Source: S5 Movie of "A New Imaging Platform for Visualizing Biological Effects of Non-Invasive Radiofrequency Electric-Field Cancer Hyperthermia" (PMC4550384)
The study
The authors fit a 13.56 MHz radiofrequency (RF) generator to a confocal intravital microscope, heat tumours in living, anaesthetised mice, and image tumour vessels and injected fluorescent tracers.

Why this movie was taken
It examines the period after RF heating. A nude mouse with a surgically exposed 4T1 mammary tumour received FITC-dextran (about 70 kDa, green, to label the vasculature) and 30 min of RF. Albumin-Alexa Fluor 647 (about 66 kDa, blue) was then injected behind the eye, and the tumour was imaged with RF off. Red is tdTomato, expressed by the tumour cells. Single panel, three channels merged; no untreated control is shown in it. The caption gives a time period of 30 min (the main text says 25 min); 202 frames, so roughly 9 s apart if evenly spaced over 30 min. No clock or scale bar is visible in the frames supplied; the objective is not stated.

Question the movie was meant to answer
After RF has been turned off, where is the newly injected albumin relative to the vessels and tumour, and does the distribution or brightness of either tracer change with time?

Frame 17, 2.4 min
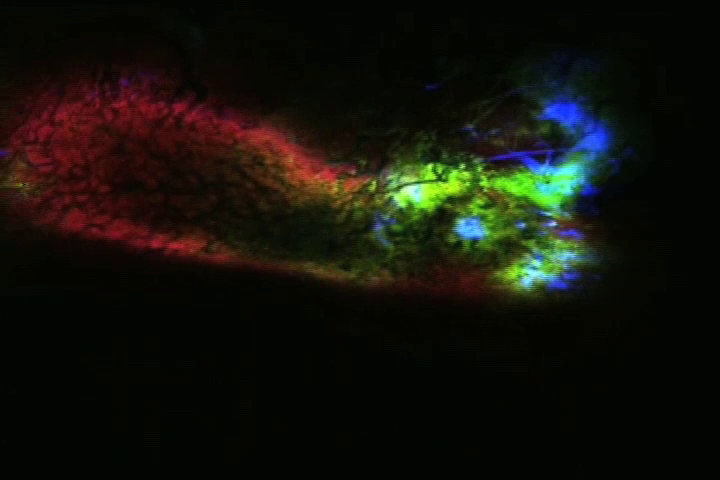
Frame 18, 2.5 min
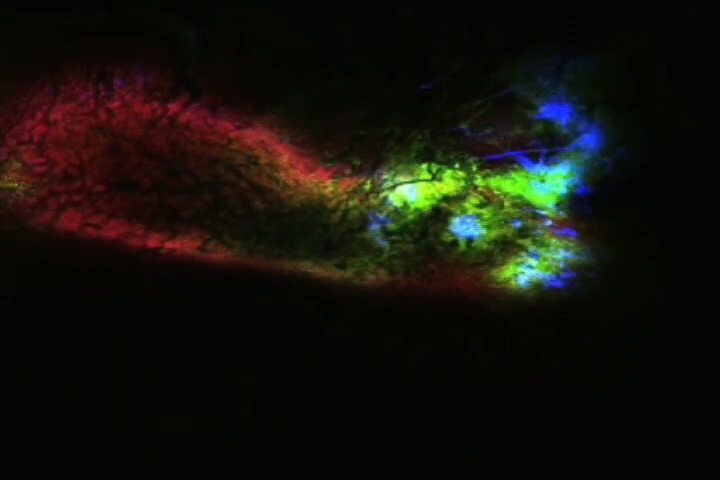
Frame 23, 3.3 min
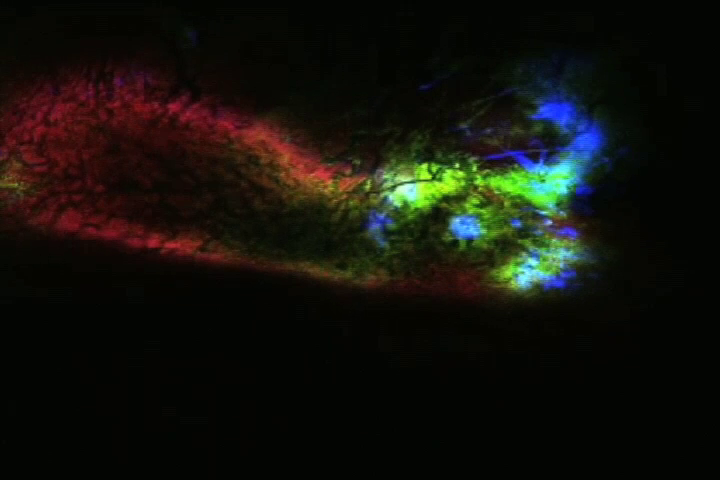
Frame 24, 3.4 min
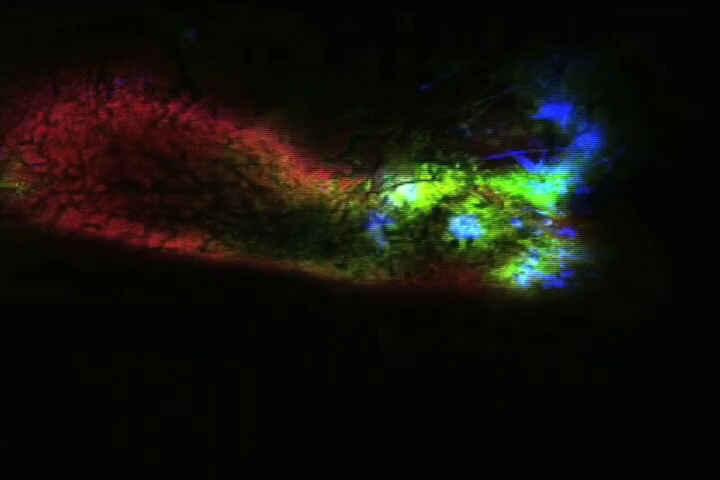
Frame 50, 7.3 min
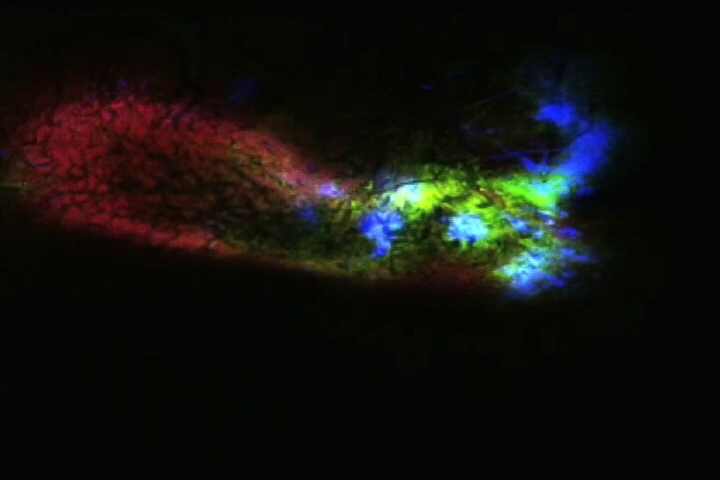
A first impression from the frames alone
Albumin fills tissue that longer-circulating dextran had labelled only weakly. Seen: at 0.0 min this zone is dark olive, with little dextran. Albumin foci then fill it progressively, and most foci stay albumin-dominated without matching dextran growth. When a similar tumour plane returns at 26.3 min the foci are present, so the filling is real. Known: the masses are similar, but 70 kDa dextran is hydrodynamically larger than albumin, albumin can bind and be carried by cells, and far-red light penetrates tissue better. Inference: after dextran's plasma level fell, local perfusion or wall permeability may have risen, or the tissue may admit or retain albumin selectively. A late, RF-related opening is only one possibility, because the movie has no control.

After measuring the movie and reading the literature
Late albumin fills tissue earlier dextran marked weakly
In one heated mouse tumour, fluorescent albumin injected after heating spread over about 25 minutes from eight patches, four of them in tissue that an earlier dextran dye had marked only faintly, but it tended to follow the dextran gradient and the colour mismatch shifted with focal depth, so no selective or heat-caused opening is shown.

The tests that would settle cause do not exist here: no animal received both tracers together, no unheated animal received both in sequence, and there are no plasma samples or z-stacks. What follows concerns one tumour in one movie.

The filling is real. After correction for drift, albumin appears first at the right end and the 520- and 440-px foci, then leftwards. Eight of eight segmented foci brighten, 3.7- to 15-fold. Four of the eight began dextran-weak, at 0.09-0.20 of the bright end, and first pass threshold at 4-14 min. In the mid zone, about 85% of newly blue pixels began below a quarter of the bright end's dextran; blue rises 10.9-fold and green 2.2-fold. Tissue that never fills shows the same two-fold green gain, so no focus-specific dextran entry is visible. A cruder rigid alignment gives the same direction with smaller values.

Several measurements go against the first reading. Albumin does not seek dextran-poor tissue: filled fraction rises with starting dextran, 0.26 to 0.75 across quintiles of the mid zone and 0.43 to 0.95 over the wider region. Correlation with arrival is in that direction in 7 of 8 strips. The view at 26.3 min is another plane: green and red structure no longer match, and foci kept between 0 and 93% of their area there. The right arc turns from blue to cyan, while two bright foci turn nearly pure blue. "Albumin-only" thus depends on depth, and clipped blue exaggerates it. Three of the four dextran-weak foci do stay albumin-dominated in both planes; this is the unexplained residue.

The best-supported account is ordinary patchy leakage and spread of a fresh tracer beside one given at least half an hour earlier. This is inference. Selective retention or newly opened vessels remain possible, and heating as the cause cannot be judged. Other movies opened lack the tracer pair.

The source paper already remarks that albumin perfuses more than dextran, offers reasons, and shows both channels and curves in Fig 8. The nearest outside work finds that sequentially injected particles in 4T1 tumours rarely colocalize, even one particle type in two dyes, without heating. Older work with two vessel dyes found no extra mismatch from sequential dosing, so timing alone should not be assumed. What is left as new is only a local description: four of eight foci, their order, and their dependence on plane.

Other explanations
(1) Mainly optical or display: far-red light detected from depths where green and red are lost, plus clipping and focal drift; about 15% as dominant cause of the mismatch. For: the 520 and lower 440 foci keep blue near 220-250 while green falls about four-fold between planes. Against: growth of blue from near zero over 25 min is too large and ordered to be optical alone.
(2) Albumin-specific entry or retention (smaller hydrodynamic size, binding, carriage by cells), about 10%. For: three of 4 dextran-weak foci stay albumin-dominated in both planes; albumin binding in tumours is a known idea (SPARC, PMC6831305, abstract only). Against: no same-time dextran comparison, and dextran-rich tissue fills first.
(3) New vessel opening after dextran, unrelated to RF, about 7%. For: staggered onsets of 4.3-14.2 min in the four dextran-weak foci; transient leakages are described in 4T1. Against: arrival order tends to follow pre-existing dextran, so no new site is demanded.
(4) RF-caused late opening, about 3% as shown by this movie. For: Fig 7E shows no albumin entry without RF; leakage up to 6-8 h after heating is described in PMC8534089. Against: that control is a different animal and field, and no sham received both tracers in sequence. RF could contribute to the best explanation; this movie cannot test it.

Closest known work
Nearest: PMC9820361 (passages opened). 4T1 tumours, ~100 nm particles in FITC/Cy dyes, injected together or hours apart; sequential doses rarely colocalize, also for one particle type in two dyes, attributed to unstable macroleakages; co-distribution in ~2500 um2 regions is 78-89% sequential, 96% simultaneous. Same: sequential two-tracer mismatch with patchy leakage in 4T1. Different: nanoparticles, no heating, hours apart.
PMC4550384 (source, opened): same movie; states albumin exceeds dextran. Left as new: only the local measurements in this one movie (4 of 8 foci, arrival order, plane-dependence), not a mechanism.
PMC2033749 (passages opened): two perfusion dyes together or 20 min apart in melanoma xenografts; mismatch no greater after sequential dosing. This evidence speaks against assuming that timing alone creates mismatch; it concerns vessel staining, not leakage.
PMC8534089 (passages opened): heating to 41 C triggers liposome extravasation, reported up to 6-8 h later; no two-tracer mismatch in the passages read.
PMC5347121 (passages opened): RF raised Alexa 647-albumin 30-40% in 4T1 at 24 h; no dextran found.
PMC4927593 (passages opened): same platform, albumin and quantum dots; no matching result in passages read.

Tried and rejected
Lateral drift as the cause: rejected; foci grow after flow and rigid registration. Red bleed as the cause: explains faint blue in the tdTomato mass, not foci reaching 190-246. Albumin preferring dextran-poor tissue: rejected by quintiles under both registrations and by strip correlations. Dextran rising specifically with local albumin: green rises smoothly before and after arrival, with red, and equally in unfilled tissue; under rigid shift the unfilled gain is even larger (1.87 vs 1.61). Single-threshold effect: results hold at thresholds 80-200. Repeated frames: none. Replication in S1, S3, S4: no suitable second tracer; S3 tumour red more than doubles then collapses, consistent with focus or brightness changes. The first run's claim that "most blue foci survive refocus" is narrowed: 4 of 8 keep over 47% at frame 178 with fixed coordinates (93, 74, 72, 48%), one keeps 47%, three keep 28% or less. No diffusion coefficient was fitted, lacking a calibrated scale and plasma curve.

